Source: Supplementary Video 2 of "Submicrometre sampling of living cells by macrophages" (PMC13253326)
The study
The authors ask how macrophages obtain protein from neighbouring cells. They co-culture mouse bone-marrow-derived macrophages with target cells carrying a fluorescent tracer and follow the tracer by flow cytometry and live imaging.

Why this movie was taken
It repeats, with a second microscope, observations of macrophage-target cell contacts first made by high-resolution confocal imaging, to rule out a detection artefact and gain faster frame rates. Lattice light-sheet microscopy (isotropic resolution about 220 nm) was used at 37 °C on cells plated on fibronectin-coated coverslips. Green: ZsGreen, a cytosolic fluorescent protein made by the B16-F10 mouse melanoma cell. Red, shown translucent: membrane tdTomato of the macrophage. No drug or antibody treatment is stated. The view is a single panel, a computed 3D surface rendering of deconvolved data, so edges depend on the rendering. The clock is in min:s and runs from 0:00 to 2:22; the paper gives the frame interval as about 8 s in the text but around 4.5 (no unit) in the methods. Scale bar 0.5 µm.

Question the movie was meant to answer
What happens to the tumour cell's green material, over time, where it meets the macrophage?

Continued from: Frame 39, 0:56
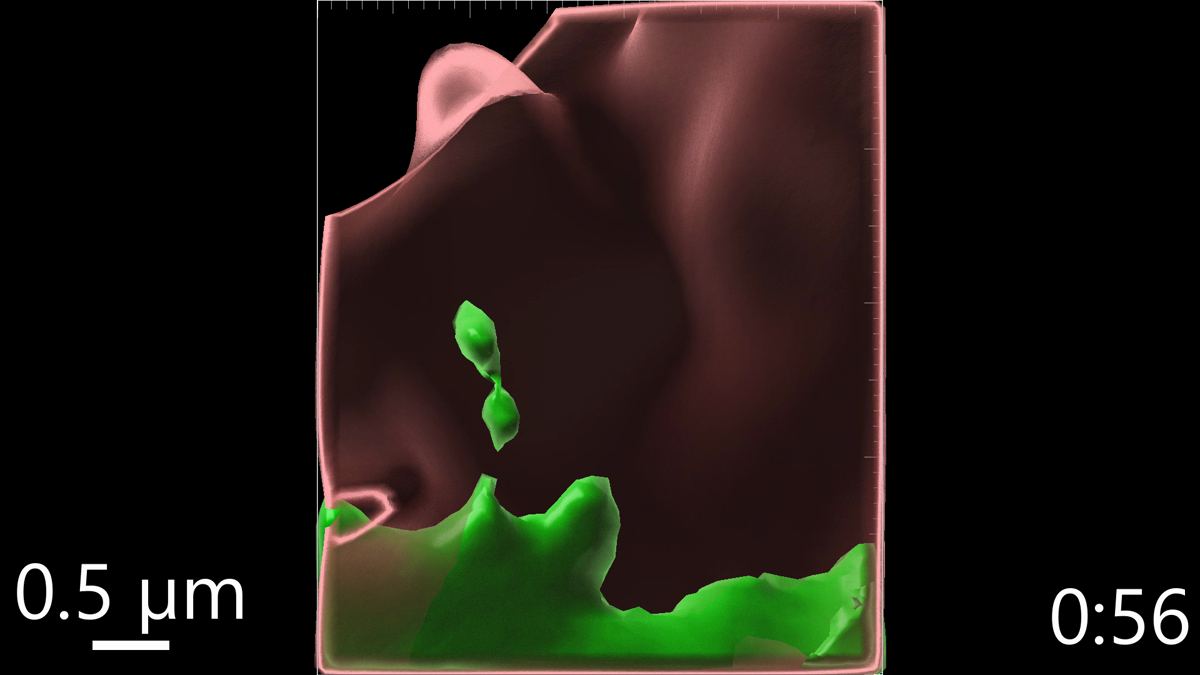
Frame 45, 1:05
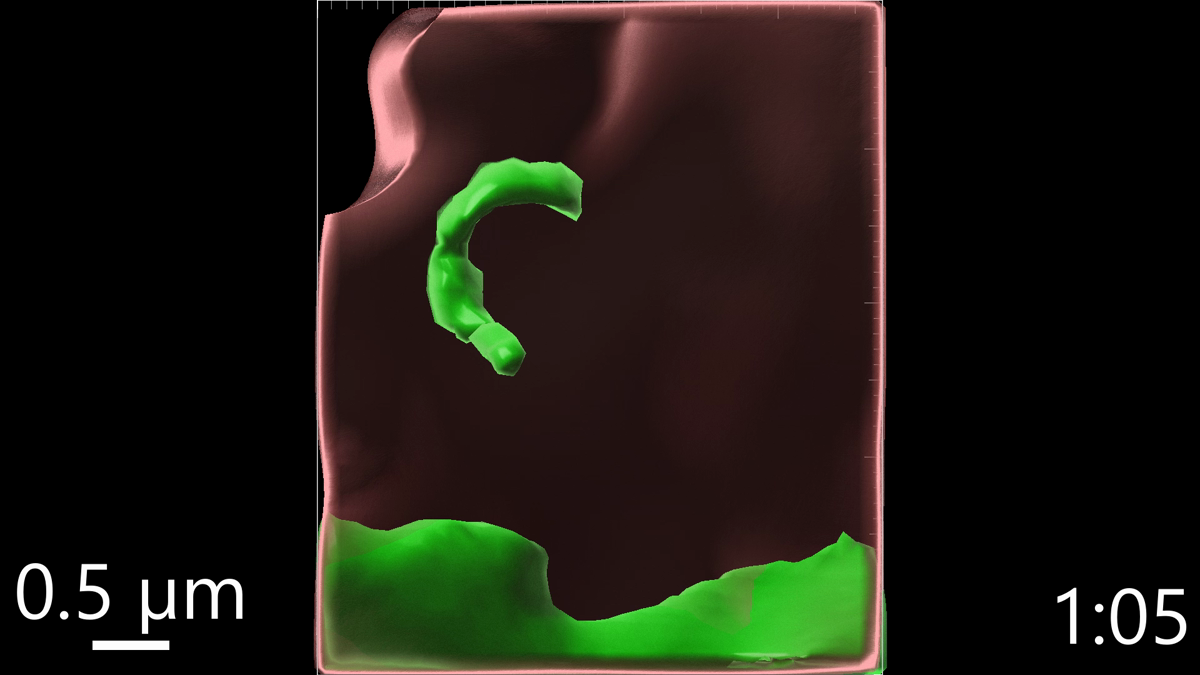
The melanoma cell has lost its protrusions at this site, while ZsGreen now forms a curved tube well away from it, strengthening the case for detached cytoplasm. By 1:01 the spike and lobe had sunk by about 0.2 and 0.4 µm, and the nearest separate body was almost 1 µm above the tumour surface, up from 0.15 µm. By 1:05 an open arc about 2 µm long and 0.25 µm thick spans the sites of the two bodies seen one recorded step earlier. They may have fused, but were more likely parts of one tube joined below threshold.

The arc resembles the loop at 0:52, so I dismissed that loop too readily at 0:56. The tube may line or curl around a macrophage compartment, though none is resolved. The macrophage also closed its basal opening again and spread at its far edge. This would suit retention of the material, but membrane enclosure, and thus uptake, is still unproven.

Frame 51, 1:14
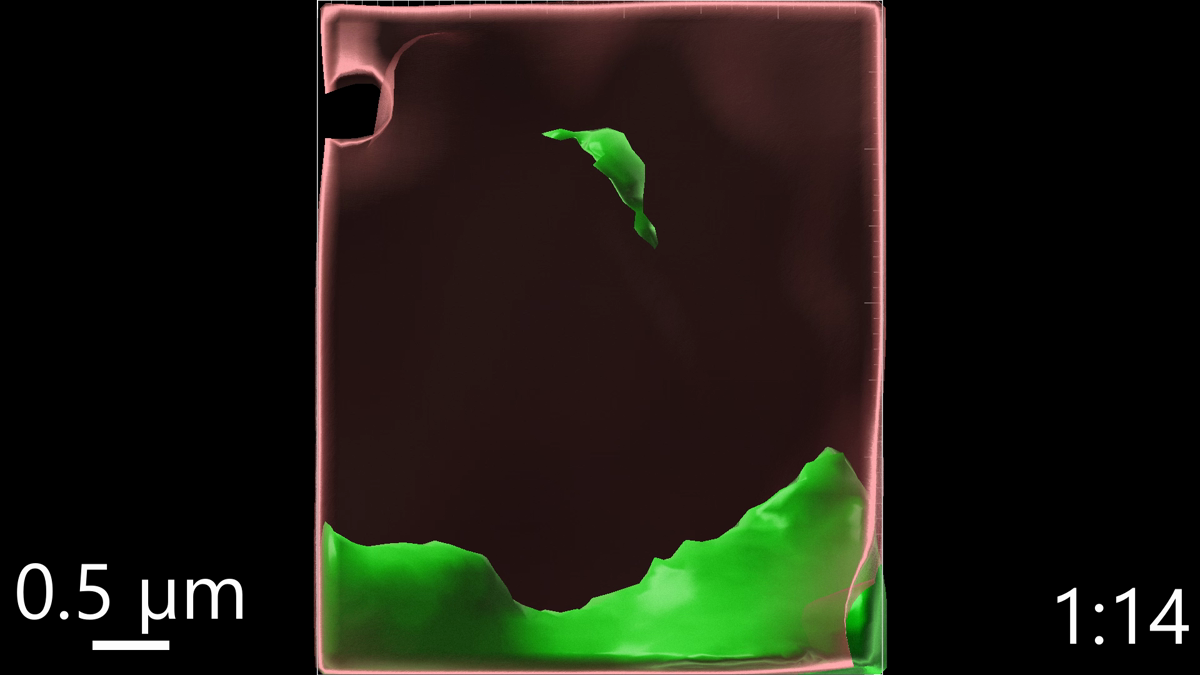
The detached tumour cytoplasm is breaking up and thinning rather than staying as one stable tube. In one recorded step, by 1:10, the arc had parted near its middle into a crescent and a spindle, each about 0.9 µm long and about 0.4 µm apart. By 1:14 the spindle had vanished and the crescent had become a tapered streak, shifted about 0.4 µm sideways, with a pinch near one end. Tube fission into smaller carriers would fit, but so would a continuous tube thinning below the surface threshold, since this material has parted and reappeared before. Loss of ZsGreen by digestion is unlikely so quickly.

The streak lies about 1.7 µm from the melanoma cell, whose nearest peak rose about 0.4 µm, perhaps starting another protrusion. A ragged gap also opened at the base of the tumour's ZsGreen surface by 1:10 and had closed by 1:14, so ZsGreen there hovers near threshold or is briefly excluded. The macrophage meanwhile filled in most of the notch at its far margin, leaving a hole about 0.35 µm wide, and opened a small basal window. Its membrane still shows no resolved boundary around the ZsGreen, so the material looks separate but not demonstrably enclosed.

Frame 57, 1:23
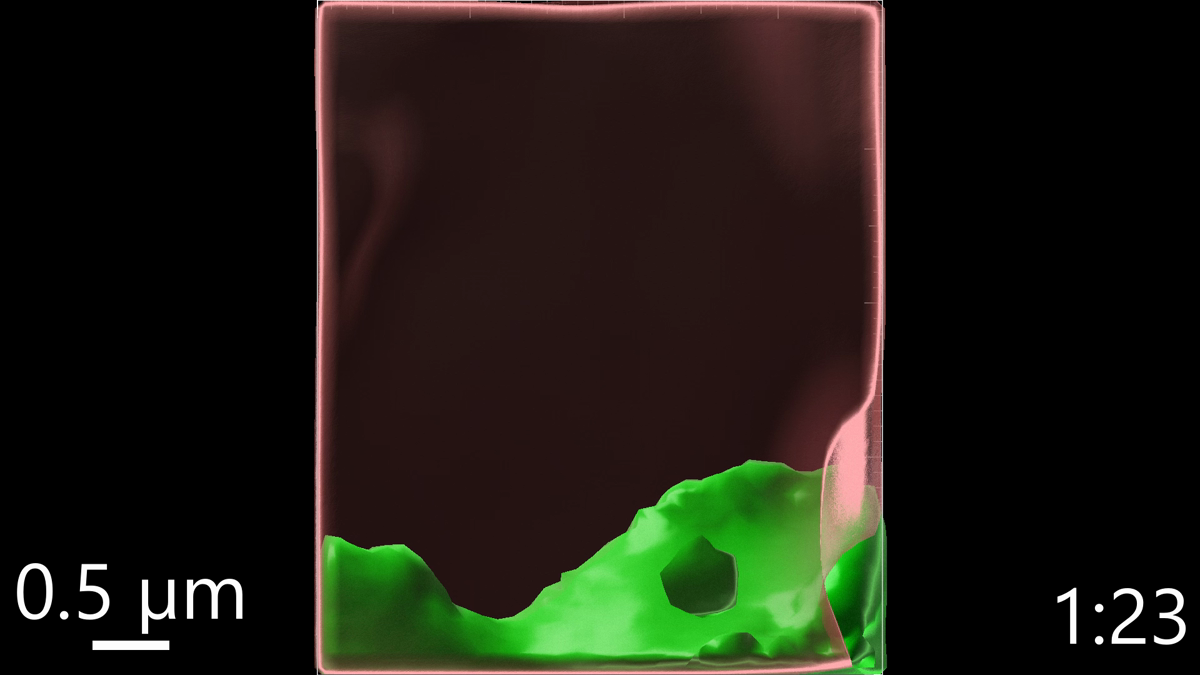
The last visible piece of detached tumour cytoplasm has disappeared, and the melanoma cell is now being reshaped at its surface. The ZsGreen streak was lost in one recorded step, by 1:19, and has not returned by 1:23. It probably thinned or dispersed below the surface threshold, or left the imaged volume; digestion within about 5 s is unlikely. Its fate, including uptake, is therefore unresolved.

The melanoma peak broadened into a dome without rising, so my suggestion of a new protrusion is not supported. By 1:23 a gap about 0.5 µm wide had opened in its ZsGreen surface. This could be an indentation pressed in by the macrophage, a ZsGreen-excluding organelle, or a thin region at the cropped edge of the volume.

The macrophage sealed its far hole by 1:19, then widened the basal window into a slit about 1.7 µm tall beside the dome. Its membrane thus keeps remodelling at the contact after the fragments vanish.

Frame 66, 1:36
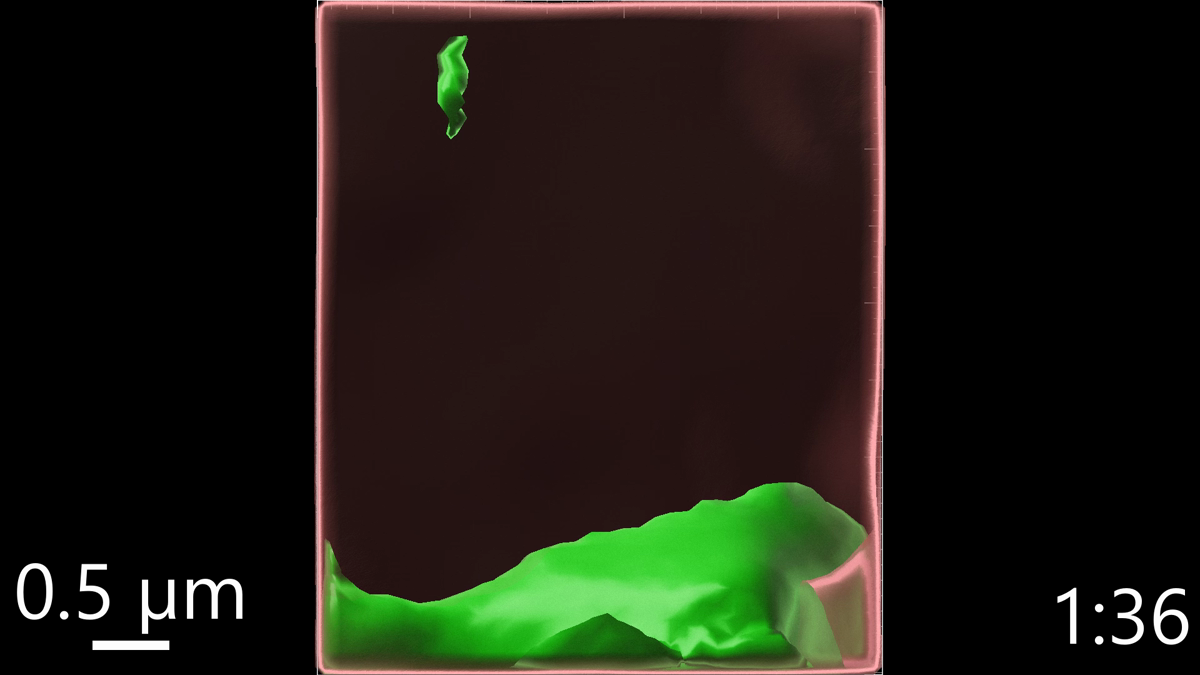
Separate ZsGreen material is present again well away from the melanoma cell, so some of its cytoplasm probably persisted rather than being destroyed. A spindle about 0.9 µm long appeared by 1:28, roughly 1.7 µm from the tumour surface, then was missing at 1:32. By 1:36 a thinner piece, about 0.7 by 0.2 µm, lay some 0.9 µm from the spindle's site, farther from the tumour. If they are the same body, it could be carried by macrophage transport or drift within a tube or compartment, but identity and path are unseen. This weakens my calling the streak the "last" visible piece: it may only have fallen below the surface threshold, though a new fragment could have entered the volume.

In the tumour cell, the gap became a groove and was crossed by a thin bridge; by 1:36 its upper part had filled but notches remained along the base. A fixed organelle fits poorly with such fast changes, while a transient indentation or ZsGreen hovering around threshold at the cropped face would both fit. The macrophage shortened its slit from about 1.7 to 0.9 µm. No membrane boundary is resolved around the ZsGreen, so uptake remains unproven.

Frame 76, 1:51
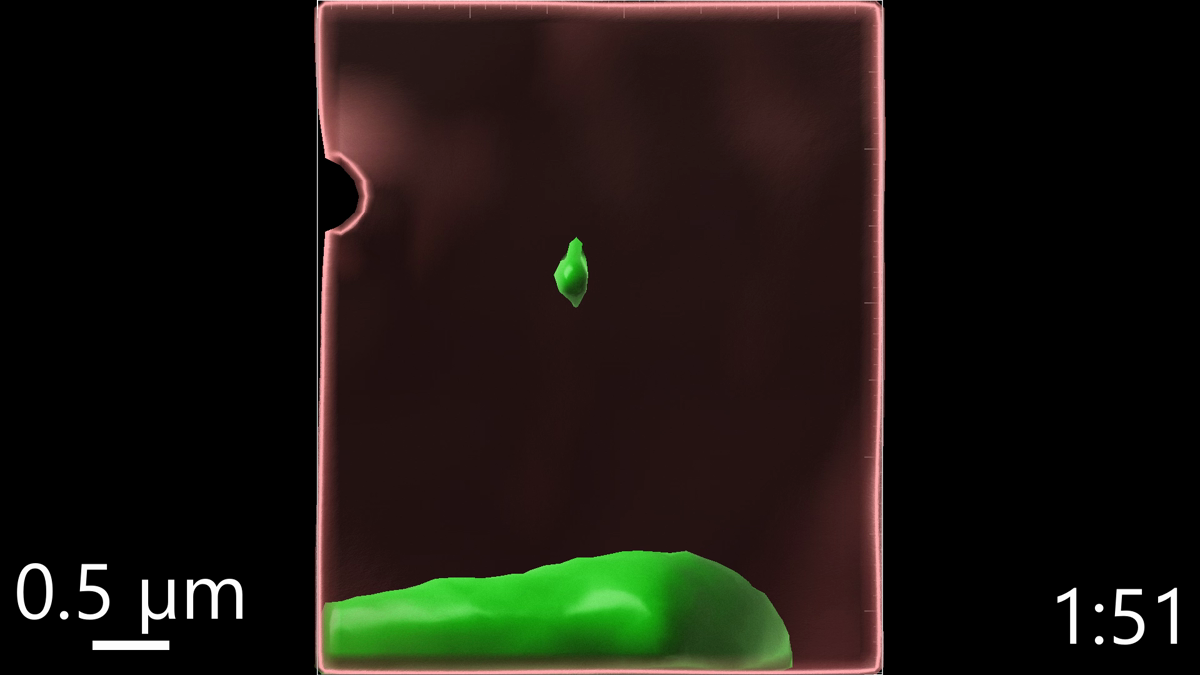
Detached ZsGreen persists inside the macrophage-side region while the melanoma surface settles, but its movement is not a steady inward journey. The piece from 1:36 narrowed at its middle by 1:42, yet by 1:47 it was a fuller rod about 0.95 µm long, so that waist did not visibly lead to division. By then its far end reached the edge of the imaged volume. By 1:51 only a body about 0.45 µm long remains, roughly 1.4 µm away and nearer the tumour cell. Motor-driven transport could cover this in one recorded step, but the rod may well have left the cropped volume and a different body appeared. This weakens my suggestion of carriage away from the contact.

The tumour peak fell by about 0.45 µm, its side margin drew back by about 0.4 µm in the last recorded step, and the notches at its base, which had deepened again by 1:42, shrank by 1:47 and were gone by 1:51, suggesting relaxation or retraction. The macrophage sealed its basal slit by 1:47 and opened a notch about 0.5 µm wide at its far margin by 1:51. The ZsGreen still lies 1.6 µm from the tumour surface without a resolved enclosing membrane.

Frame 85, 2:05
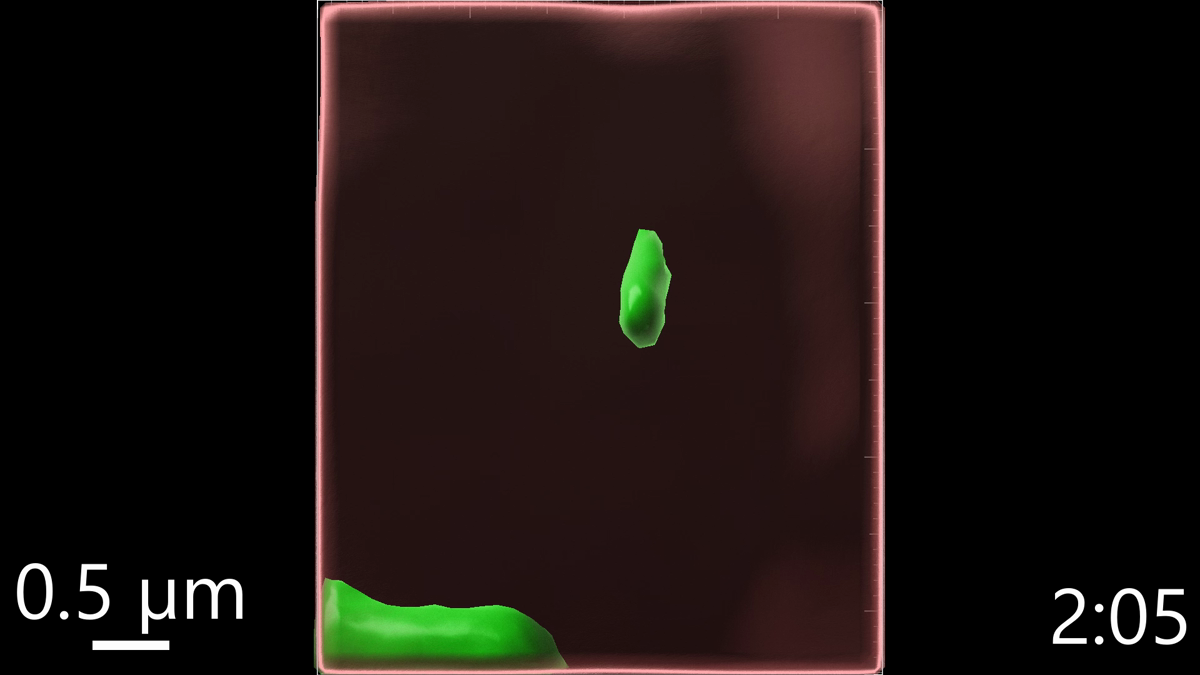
The detached tumour cytoplasm now behaves as one lasting body while the melanoma cell withdraws from the contact. The ZsGreen body can be followed through four successive recorded shapes, the longest continuous track so far, drifting sideways by about 0.5 µm at roughly 0.03–0.05 µm/s. That suits slow carriage with the macrophage's cytoplasm or membrane better than sustained fast motor transport. It also lengthened from about 0.45 to 0.8 µm, briefly with a bent, necked end. Separated cytoplasm is unlikely to make this much new ZsGreen so quickly, so nearby material probably merged with it or rose above threshold.

The melanoma margin retreated by about 1.5 µm in the opposite sideways direction, mostly after 1:56, passing through small surface points that vanished within one recorded step. Because body and tumour move oppositely, a shift of the whole field cannot explain both. This suggests retraction, although the mass may be sliding out of the cropped volume. The macrophage's far notch widened to about 0.9 µm, then closed by 2:00, leaving a fold that smoothed away by 2:05. The body now lies about 1.9 µm from the tumour surface, favouring retention by the macrophage, but no enclosing membrane is resolved.

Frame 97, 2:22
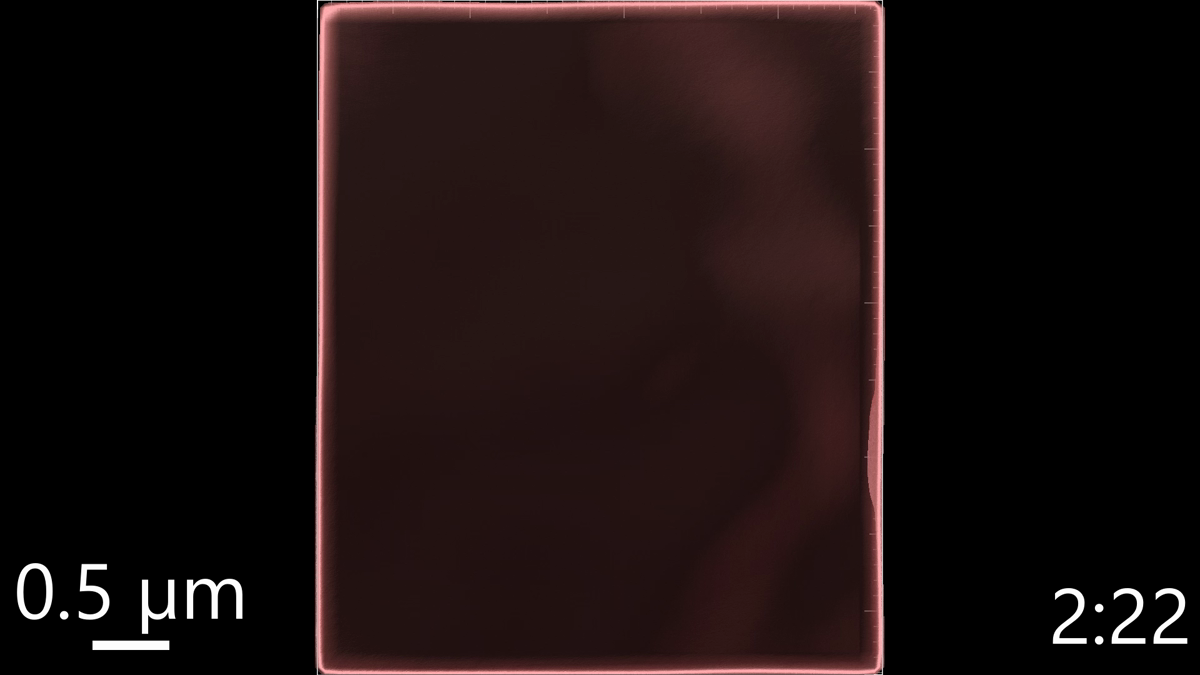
The melanoma cytoplasm and its detached fragment are both lost from view, with no reconnection seen before they disappear. From 2:05 to 2:18 the tumour margin slid sideways by about 1.3 µm. The ZsGreen body reversed its earlier drift and moved the same way by about 1 µm, speeding up from roughly 0.04 to 0.1 µm/s, while macrophage surface folds shifted in that direction by only about 0.5 µm. Some of this motion is therefore shared, from cell movement or sample drift, but the tumour and parcel also appear to move relative to the macrophage's surface. Before 2:05 tumour and body moved oppositely, so whole-field motion does not remove the case for retraction and independent carriage then.

The body first stretched to about 0.9 µm, then rounded to about 0.6 µm, as a soft, separate parcel might. By 2:22 it and the last tumour sliver were gone in one recorded step. The sliver was already at the edge; the body was still about 0.9 µm from the side of the volume, too far for its recent speed, so it more likely left in depth or fell below threshold than was digested.

Overall, the movie supports tumour fingers stretching, necking and shedding cytoplasm into macrophage territory, consistent with trogocytosis. Macrophage surface is drawn in front of the parcel and apparently behind it, but also around most of the tumour mass, so membrane enclosure and the parcel's final fate remain unseen.

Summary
A macrophage and a melanoma cell press together at a contact remodelled within seconds, where tumour cytoplasm comes apart from its cell. At 0:00 the tumour's ZsGreen-filled cytoplasm already carried a protrusion about 0.9 µm tall into the macrophage's territory. By 0:28 it was a thin finger, partly because its tip advanced about 0.9 µm and partly because the tumour surface around it fell back. A waist appeared at 0:33 and tightened by 0:37; by 0:42 a piece stood apart from a blunt stump. A loop and sliver lay apart at 0:52, a beaded string at 0:56 and a curved tube at 1:05. This material fragmented, disappeared by 1:19, and similar bodies reappeared from 1:28. One was followed from 1:51, at first drifting opposite to the retreating tumour margin, then moving with it after 2:05, before both were lost by 2:22. Throughout, macrophage membrane advanced, withdrew and opened gaps. In other systems, trogocytosis nibbles living neighbours using adhesion and actin (PMC8161413), and macrophage bites averaged about 1 µm across (PMC12716991), similar to the larger pieces here; forces, actin and tumour membrane were unlabelled in this movie.

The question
The movie answers partly. Where it meets the macrophage, the tumour cell's ZsGreen-filled cytoplasm extends as a finger (0:00–0:28), thins at a neck (0:33–0:37) and separates into bodies lying apart from the cell (0:42–0:52, again at 1:05). Later bodies lay 1.6–2.8 µm from the tumour surface, with no reconnection resolved. Macrophage surface is drawn in front of these bodies and apparently behind them, so they lie within the volume rendered as macrophage; much of the tumour mass does too, so this does not prove uptake. No enclosing membrane is resolved, a tether below threshold could persist, and bodies vanish and reappear between frames. The study's companion confocal movie shows the same order at another contact, a finger and then a separate body by about 3:30; separate ZsGreen then remained present in every recorded shape until nearly 10 min, up to about 4.5 µm away. That makes a one-off rendering artefact less likely and supports retention, but two selected, thresholded contacts cannot show how common this is.

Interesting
Necking occurred without a visible macrophage collar (0:33–0:37), and a beaded string followed (0:56). The finger may be drawn out as the tumour margin recedes and then break under tension. In vitro, elongation cut membrane tubes only when a protein scaffold resisted lipid flow (PMC5576516), so an unseen coat, or an unseen collar, may act here. Confidence: moderate for necking, low for mechanism. Label tumour membrane and macrophage actin, then inhibit Arp2/3 or dynamin in each cell separately.

Curved ZsGreen shapes recurred (0:52, 1:05). Cytoplasm might wrap around a macrophage compartment, or a flexible tube might simply curl. Confidence: low. Label macrophage endosomes, lysosomes and plasma membrane, and image the unthresholded volume.

Gaps in the macrophage surface opened and closed beside the tumour cell within seconds (0:15–0:37, 1:23–1:47), and gaps in the tumour's own ZsGreen surface came and went (1:10, 1:23–1:47). The macrophage may repeatedly probe and indent its neighbour; signal fluctuating around the surface threshold could mimic this. Confidence: low. Compare raw intensities with actin and tension reporters, including contacts where no cytoplasm detaches.

